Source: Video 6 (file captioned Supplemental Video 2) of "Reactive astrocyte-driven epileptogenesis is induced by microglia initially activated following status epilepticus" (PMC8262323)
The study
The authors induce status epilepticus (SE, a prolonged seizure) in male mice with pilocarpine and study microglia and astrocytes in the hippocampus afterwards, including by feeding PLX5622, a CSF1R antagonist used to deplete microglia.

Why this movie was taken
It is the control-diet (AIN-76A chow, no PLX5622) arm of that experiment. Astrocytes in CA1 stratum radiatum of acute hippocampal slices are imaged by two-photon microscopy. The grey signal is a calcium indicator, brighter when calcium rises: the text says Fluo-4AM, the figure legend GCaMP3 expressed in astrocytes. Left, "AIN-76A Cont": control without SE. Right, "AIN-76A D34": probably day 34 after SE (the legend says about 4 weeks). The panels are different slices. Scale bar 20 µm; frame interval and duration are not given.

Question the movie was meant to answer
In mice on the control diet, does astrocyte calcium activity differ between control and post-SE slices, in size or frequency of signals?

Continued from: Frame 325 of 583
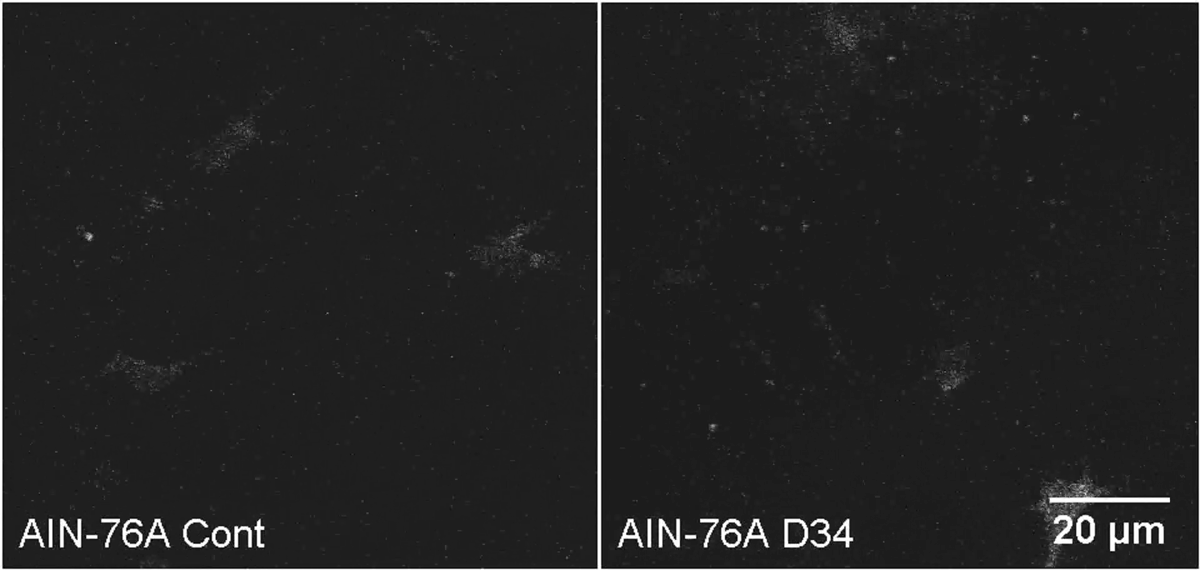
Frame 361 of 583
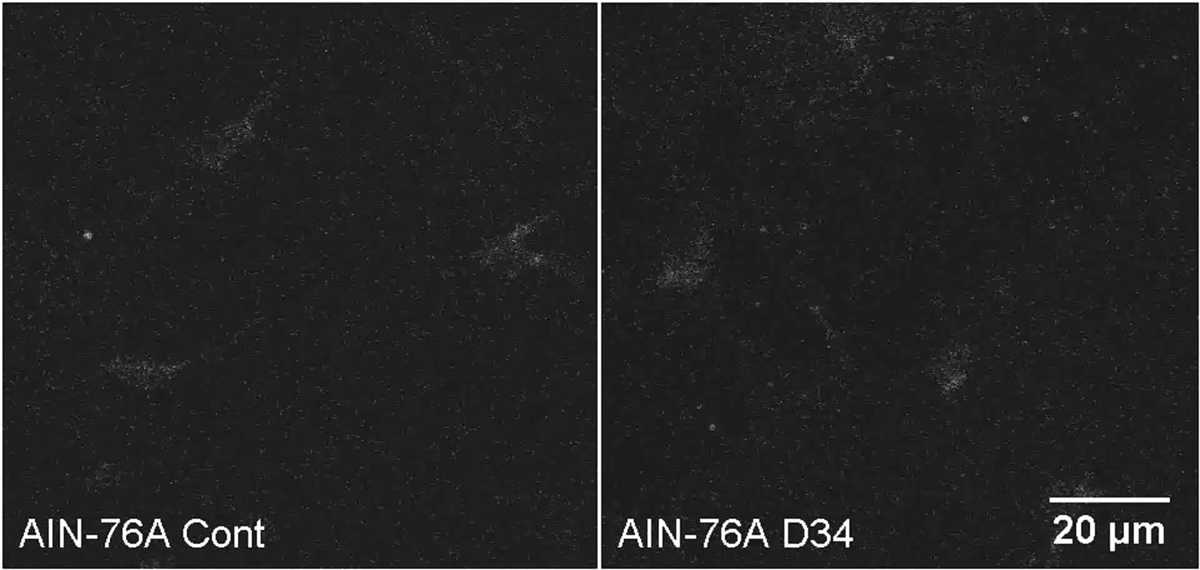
Post-SE astrocytes fired one after another in this interval. The cell beside the scale bar had lost most of its calcium signal by frame 331, while the edge-of-field soma became bright, following its partner as it did at 115. That soma peaked near 337 with short-lived process signals, was still raised at 349 and was low by 355. This fifth rise keeps its spacing near 70 frames, consistent with a store-refilling cycle, although periodic input could do the same.

A third astrocyte, probably the neighbour about 50 µm away that fired around 46, was faint through 349, bright in soma and branch at 355, and is now declining. A thin process about 25 µm from it strengthened from 343, peaked at 355 and has also faded; whether it belongs to that cell is unclear. The staggered onsets fit separate triggers or slow signalling better than one synchronous burst. The compact soma stayed unchanged, and no control soma fired.

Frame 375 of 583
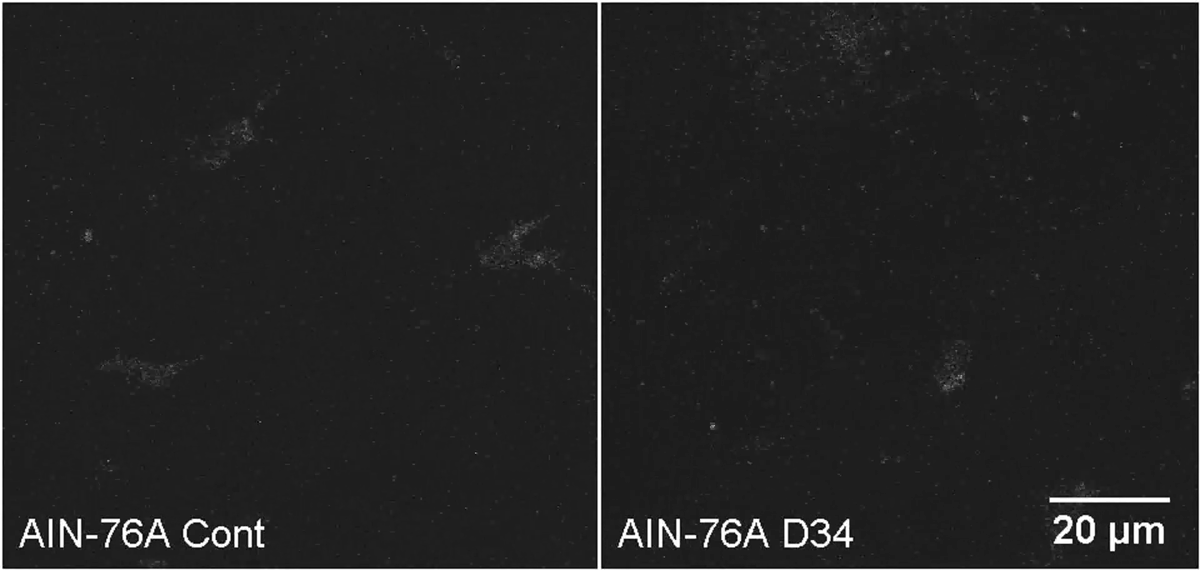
The third post-SE astrocyte has finished its calcium transient, and no other soma in that slice has followed it. Its soma and branch lost most of their signal by frame 363 and were barely visible by 366–368, so its visible rise and fall fit within about 20 frames. Background speckle also dropped at 363, but the compact post-SE soma and the control somata held their brightness, so the decline reflects clearance in that cell, probably by SERCA and plasma-membrane export. The thin process about 25 µm away persists only as a flickering trace.

About 30 µm from that soma, a patch roughly 8 µm wide hinted at 368, peaked at 370 and was almost gone by 373, probably a local process event without store release in a soma. The edge-of-field cell and the cell beside the scale bar remain low, perhaps while their stores refill.

In the control, a distal process of the soma nearest the slice's edge brightened over about 357–368, at the spot about 19 µm out that was active in the first frames, and a thin branch still shows faintly. Its soma stayed level, so this signal remained local.

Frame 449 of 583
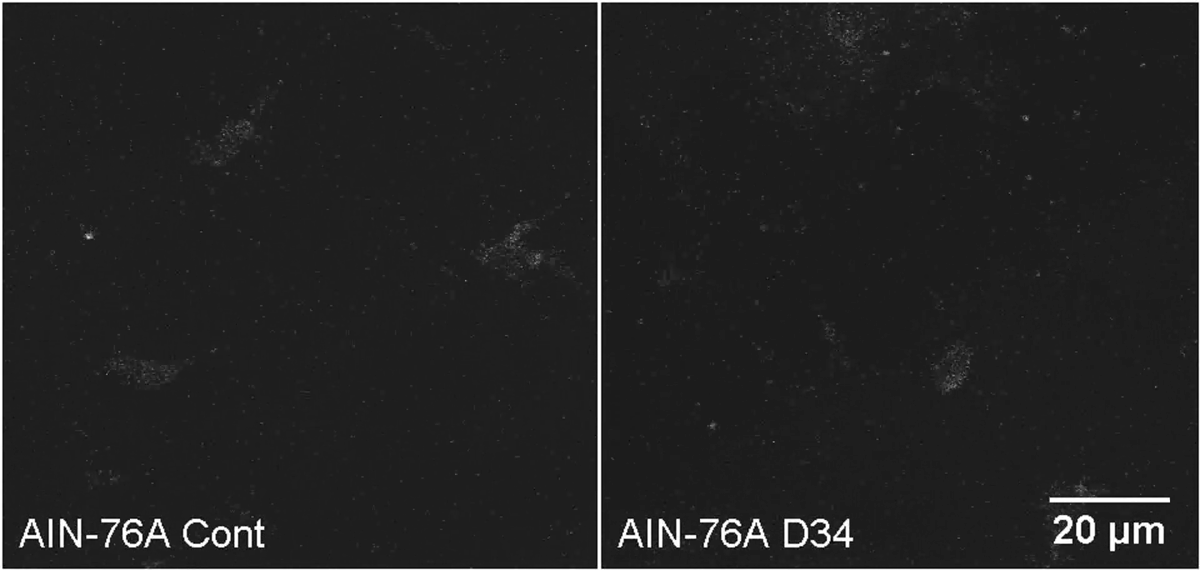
The edge-of-field post-SE astrocyte fired a sixth somatic calcium transient, on schedule: its soma was near baseline at frame 400, rose at 403, peaked near 406, was weaker at 424 and low by 437. Its rises have come every 69–76 frames, a regularity that fits an intrinsic cycle of store release and refilling, though rhythmic input remains possible. The process about 12 µm away followed the soma by two or three frames, the usual order in this cell. Each peak has been lower than or about equal to the one before; incomplete refilling could do this, but this soma also sits at the field edge in a slowly drifting slice.

The compact post-SE soma fired a third time, at 381–387, about 120 frames after its second and weaker again, with its neighbours at rest. It is therefore a slow, small responder, not a silent cell.

The cell beside the scale bar did not rise at all around the edge-of-field event. Their earlier pairing therefore looks looser, which weakens the case for a trigger always shared by both cells.

In the control, the recurrent process site about 15 µm from a soma flashed strongly at 388 and left only traces by 400; control somata stayed at rest.

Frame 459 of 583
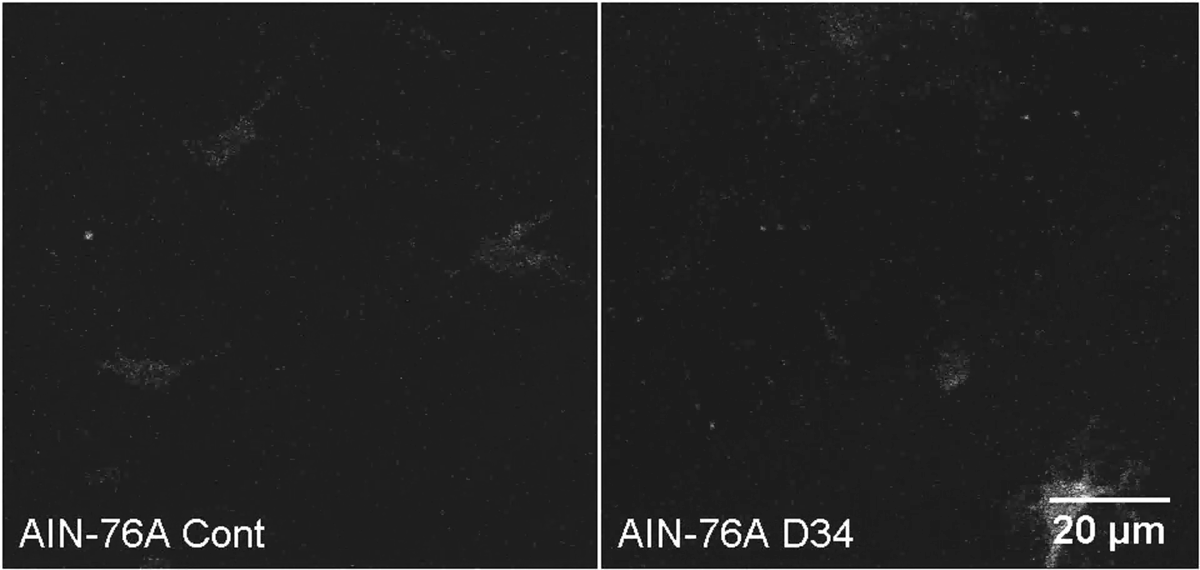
The post-SE astrocyte beside the scale bar has fired again, and the route of calcium through the cell can be followed. Its thick lower branch rose at frame 451 while the soma was still dim. The soma reached half its rise at 453–454, and fine branches up to about 10 µm away joined over 456–459. Calcium-induced opening of IP3 receptors probably carried release from branch into soma, then outward. The same branch has led the soma by two or three frames in all six of this cell's transients, so it is a consistent entry point, but it leaves the field and the true origin could lie beyond.

The edge-of-field astrocyte, which fired around 406, stays low, so this rise needed no simultaneous partner event. This cell had rested for almost 130 frames, much longer than its earlier pauses of about 45–80, while its partner kept its own rhythm. That favours separate triggers or store cycles. The compact soma and the control somata remain at rest.

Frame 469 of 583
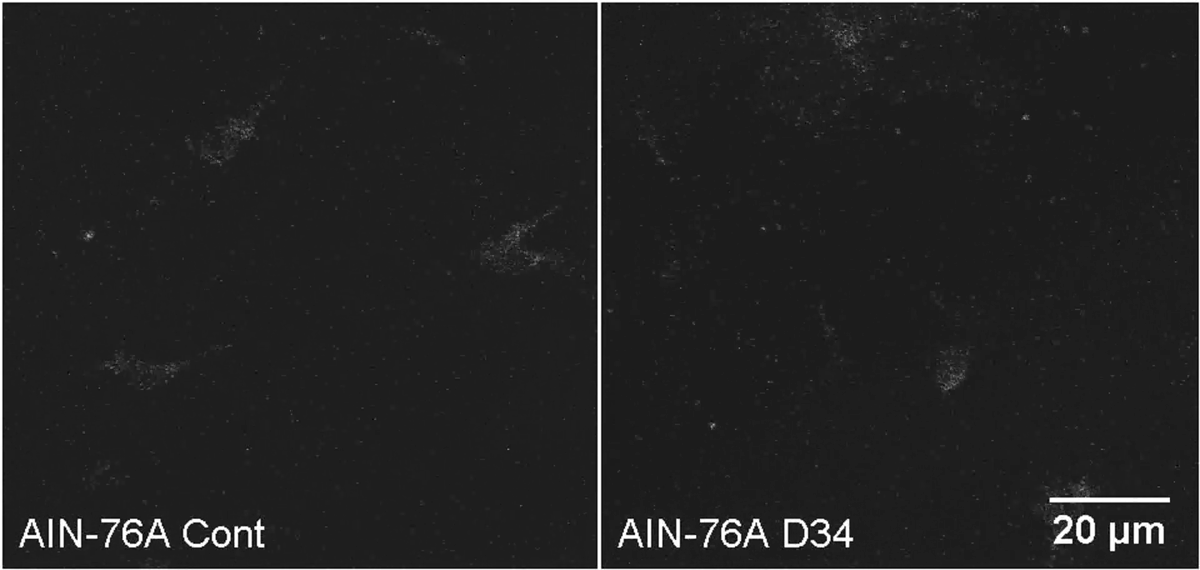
The post-SE astrocyte beside the scale bar has cleared the calcium it released. Its soma, thick lower branch and fine branches were all still bright at frame 462. The fine branches then weakened by 464, while the soma and lower branch lasted to about 466 before dropping sharply at 467, leaving only a small residue on the soma now. The high somatic phase lasted about 13 frames, the longest of this cell's six, which have ranged from 6 to 13. The duration tracks the preceding rest: the shortest event followed a pause of about 45 frames, and this one followed almost 130. That fits a store that releases longer when it has had longer to refill, with high calcium at IP3 receptors and ER emptying then probably ending release, letting SERCA and plasma-membrane export dominate.

The compact soma, about 28 µm away, stayed level throughout, so this release did not recruit it. The edge-of-field astrocyte is at most slightly raised, not yet a clear event. A thin post-SE process about 35 µm from that soma stands out now, at a site that has been active repeatedly. Control somata remain at rest, with only faint process traces.

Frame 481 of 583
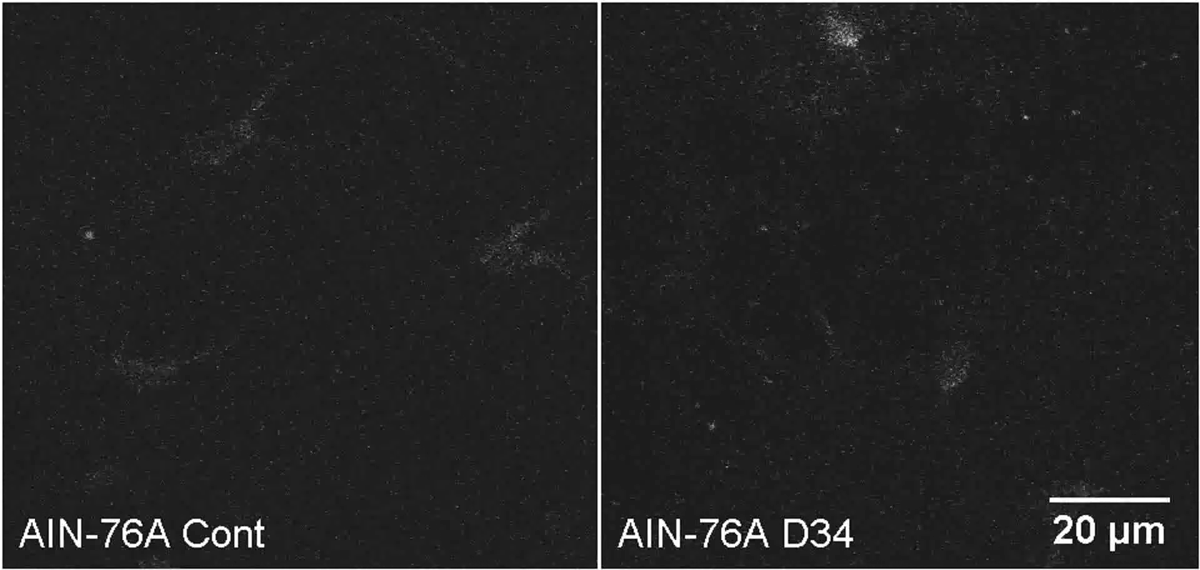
The edge-of-field post-SE astrocyte is entering its seventh somatic calcium rise, close to its 70–75-frame rhythm after the event near 406. The soma was weak at frame 471, slightly brighter at 473, then climbed in steps to its brightest now. A build-up over about eight frames fits ER release that reinforces itself through IP3 receptors once the store has refilled. Faint, diffuse signal lay around the soma before the climb, but no discrete process led; the one about 12 µm away is only now rising.

The cell beside the scale bar lost most of its residue by 473 and stays low. Its event ended before this rise began; a slow signal between them is possible, but the partner's own cycle explains the timing at least as well.

The thin post-SE process that stood out at 469 peaked near 472 and then faded, a brief local event. In the control, a thin curved process beyond one soma is faintly visible but shows no measurable change. No control soma fired, and the compact post-SE soma stayed level.

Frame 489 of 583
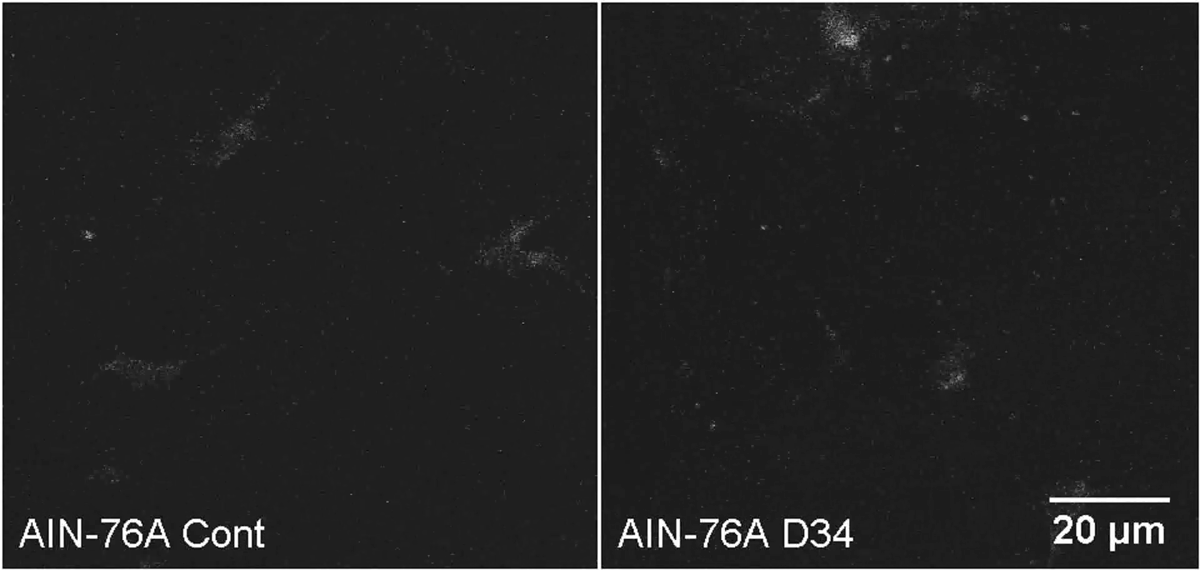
The edge-of-field post-SE astrocyte is holding its seventh transient at a high level, and calcium has now also risen in nearby processes. Its soma was already bright at frame 480, before its process about 12 µm away lit; that process stood out at 482–484, then weakened while the soma did not. The soma led, as in most of its earlier rises, with release probably spreading outward and the thin process clearing sooner. Only at 187 did the process come slightly ahead, so it is not a required trigger site.

Fainter patches appeared about 37 µm from the soma around 485 and about 25 µm away on its other side by 488. The farther patch appeared first, which fits separate local events better than one expanding wave. Both sites have flashed before when this soma was at rest.

The thin process about 20 µm from the compact soma remains faintly visible without recruiting that soma. The cell beside the scale bar is at its resting level. Control somata stay at rest.

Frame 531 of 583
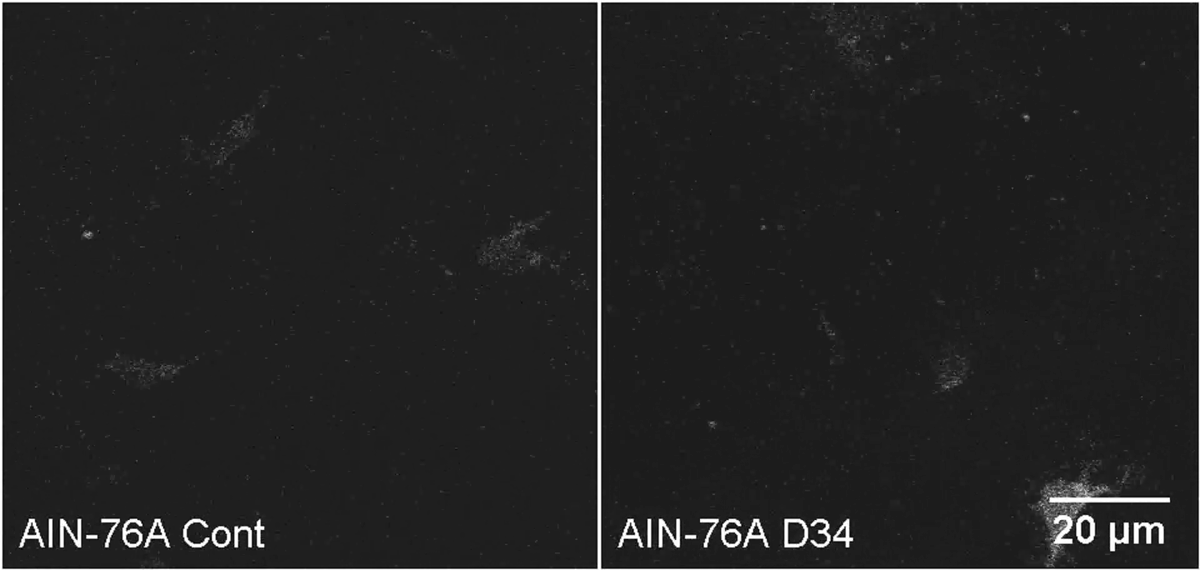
The post-SE astrocyte beside the scale bar has fired again: soma, thick lower branch and nearby fine branches are all bright. In size and spread it is mid-range for this cell, with the event near 459 its broadest. Its lower branch rose at about frame 524 and its soma at 526, the order seen in every earlier event, so branch calcium probably again primed IP3 receptor release in the soma. This rise comes about 73 frames after the last one, but this cell's earlier gaps were irregular, so a fixed cycle is not shown.

The edge-of-field astrocyte was still raised at 496, weaker at 503 and low by 510. The two cells therefore fired in turn, more compatible with separate store cycles than one shared burst.

The branch of the third post-SE astrocyte was active at 493–510 without its soma. A diffuse patch about 11 µm from the compact soma rose at 510–519, and that soma brightened only slightly.

In the control, the recurrent process site about 15 µm from a soma was active at 496–507, and the distal process of the soma nearest the edge at 504–514, neither with somatic firing.

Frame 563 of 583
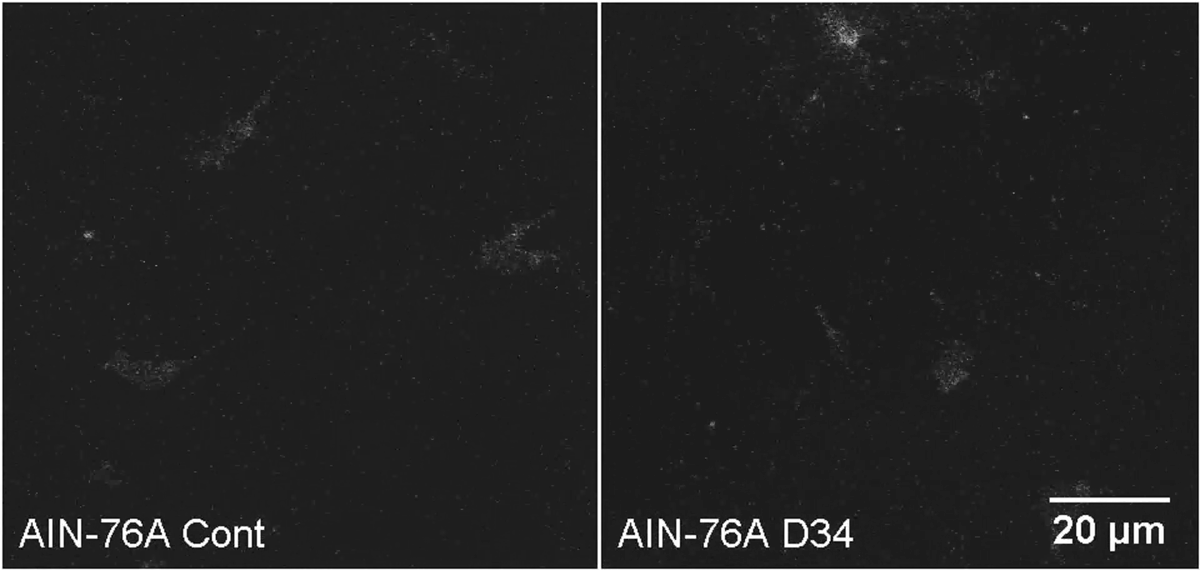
The edge-of-field post-SE astrocyte has fired its eighth somatic calcium transient, 76 frames after the last, which again fits a cycle of store release and refilling. The process about 12 µm away lit at frames 545–548 while the soma was still at rest, then faded before the soma rose at 553–558, and flickered again near 561. A lead of about ten frames with a gap between is hard to call direct spread; the early process event may have primed release, or it may have been independent, since the soma led in six earlier rises.

The branch of the third astrocyte, about 37 µm from that soma, was active at 543–555, the site that was also active at 493–510. A patch about 25 µm away on the other side is faintly visible now. The branch was active before the strong somatic rise, so it was not recruited by a wave from that soma.

The cell beside the scale bar dimmed sharply by 536 and was near rest by 542. Its event lasted about eight frames after a rest of about 60, in keeping with longer release after longer rest. The compact soma and the control somata stay at rest, with only faint process signals in the control.

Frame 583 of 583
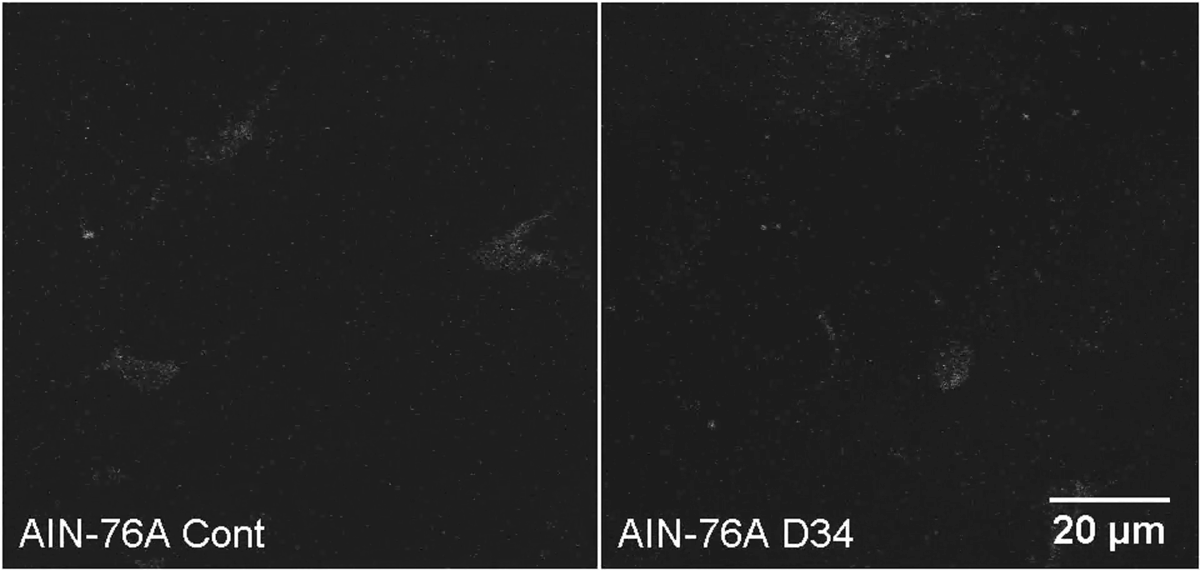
The edge-of-field post-SE astrocyte has ended its eighth transient: its soma was bright through frame 566, weakened over 570–576 and is now near baseline, as release stops and pumps dominate. The cell beside the scale bar is at rest.

Next to the compact post-SE soma, a patch about 11–15 µm away flashed at 570, nearly vanished at 573, returned broader and nearer the soma at 576–577, and is fading out now. The soma did not clearly rise, so this was probably repeated local calcium entry or small release, below the threshold for store discharge there. The recurrent control process site about 15 µm from a soma was active over 568–580, its sixth event in the recording, again without somatic firing.

Across the recording, both slices had process signals and both had somatic firing, but very unequally. Four post-SE somata fired about 20 times between them, eight, seven, three and two times. Four control somata gave one clear whole-cell event, near 308, and one weak rise, near 226. This suggests more frequent, longer whole-cell events after SE with microglia not depleted. One slice per condition cannot establish the difference, or show that microglia cause it.

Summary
Astrocytes in CA1 stratum radiatum showed two kinds of calcium activity. Small process signals appeared in both slices and usually stayed local, often recurring at one site; a control process about 15 µm from a soma lit six times. They probably reflect membrane entry or limited store release. Whole-cell events, with soma and branches rising together, fit IP3-driven ER release followed by pump clearance. They were common after SE and rare in the control.

The edge-of-field post-SE astrocyte fired eight times, peaking near frames 41, 116, 192, 262, 335, 406, 482 and 558. The cell beside the scale bar fired seven times, near 41, 114, 204, 271, 322, 459 and 531. The compact soma fired three smaller transients, near 142, 260 and 384, and a third astrocyte fired near 48 and 358. Early events in the first two cells fell close together, but later ones did not, so separate store cycles seem more likely than one shared trigger. In the control, one of four somata fired clearly, at 306–310, after its process lit at 299, and a dim one rose weakly near 226. By 583 both slices were near rest.

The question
Partly. In these two slices, whole-cell events were far more frequent after SE, about 20 from four somata against one clear and one weak event from four control somata. They also lasted longer, about 6–20 frames at half-height in the two most active cells against about four for the control event. The control event roughly tripled its soma's signal over background, so size differs less than frequency. More process events also stood out after SE, but that recording is noisier and may be scaled differently, so their rates cannot be compared safely. One slice per condition, unknown timing and possible differences in indicator level or depth prevent a general conclusion. Other studies differ: in rats after SE, events were smaller with unchanged frequency (PMC6028739), while kindled rat hippocampus had more slow transients (PMC6277884). The movie cannot address microglia without the PLX5622 arm.

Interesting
First, two features point to store refilling. The edge-of-field astrocyte fired every 69–76 frames. In the cell beside the scale bar, event duration rose with the preceding rest, from about 6 frames after 45 to about 13 after 128, in the same rank order for all six intervals. I am confident of the timing but not of the cause; the second pattern rests on one cell and was noticed afterwards. Companion recordings from the same study fit: in one field, large events vanished with the SERCA blocker CPA while small ones remained, and in another they persisted in tetrodotoxin. Imaging ER calcium directly in a regularly firing cell would test refilling.

Second, the thick lower branch of the cell beside the scale bar brightened two or three frames before its soma in all seven events, and the control soma also followed its process. Branches may be preferred entry points for release. I am confident of the order, but the post-SE branch leaves the field. Fast volumetric imaging and local IP3 uncaging in the branch would test this. By contrast, the edge-of-field soma led its nearby process in six of eight rises.

Third, the compact post-SE soma fired slowly, about 120 frames apart, with smaller and weakening transients, while its neighbours fired often. Responsiveness may vary among astrocytes, or this may be another cell type. I am confident of its three events but not of its identity. Locally applied ATP followed by S100β or Sox9 staining would test both, and dye filling would test its coupling.

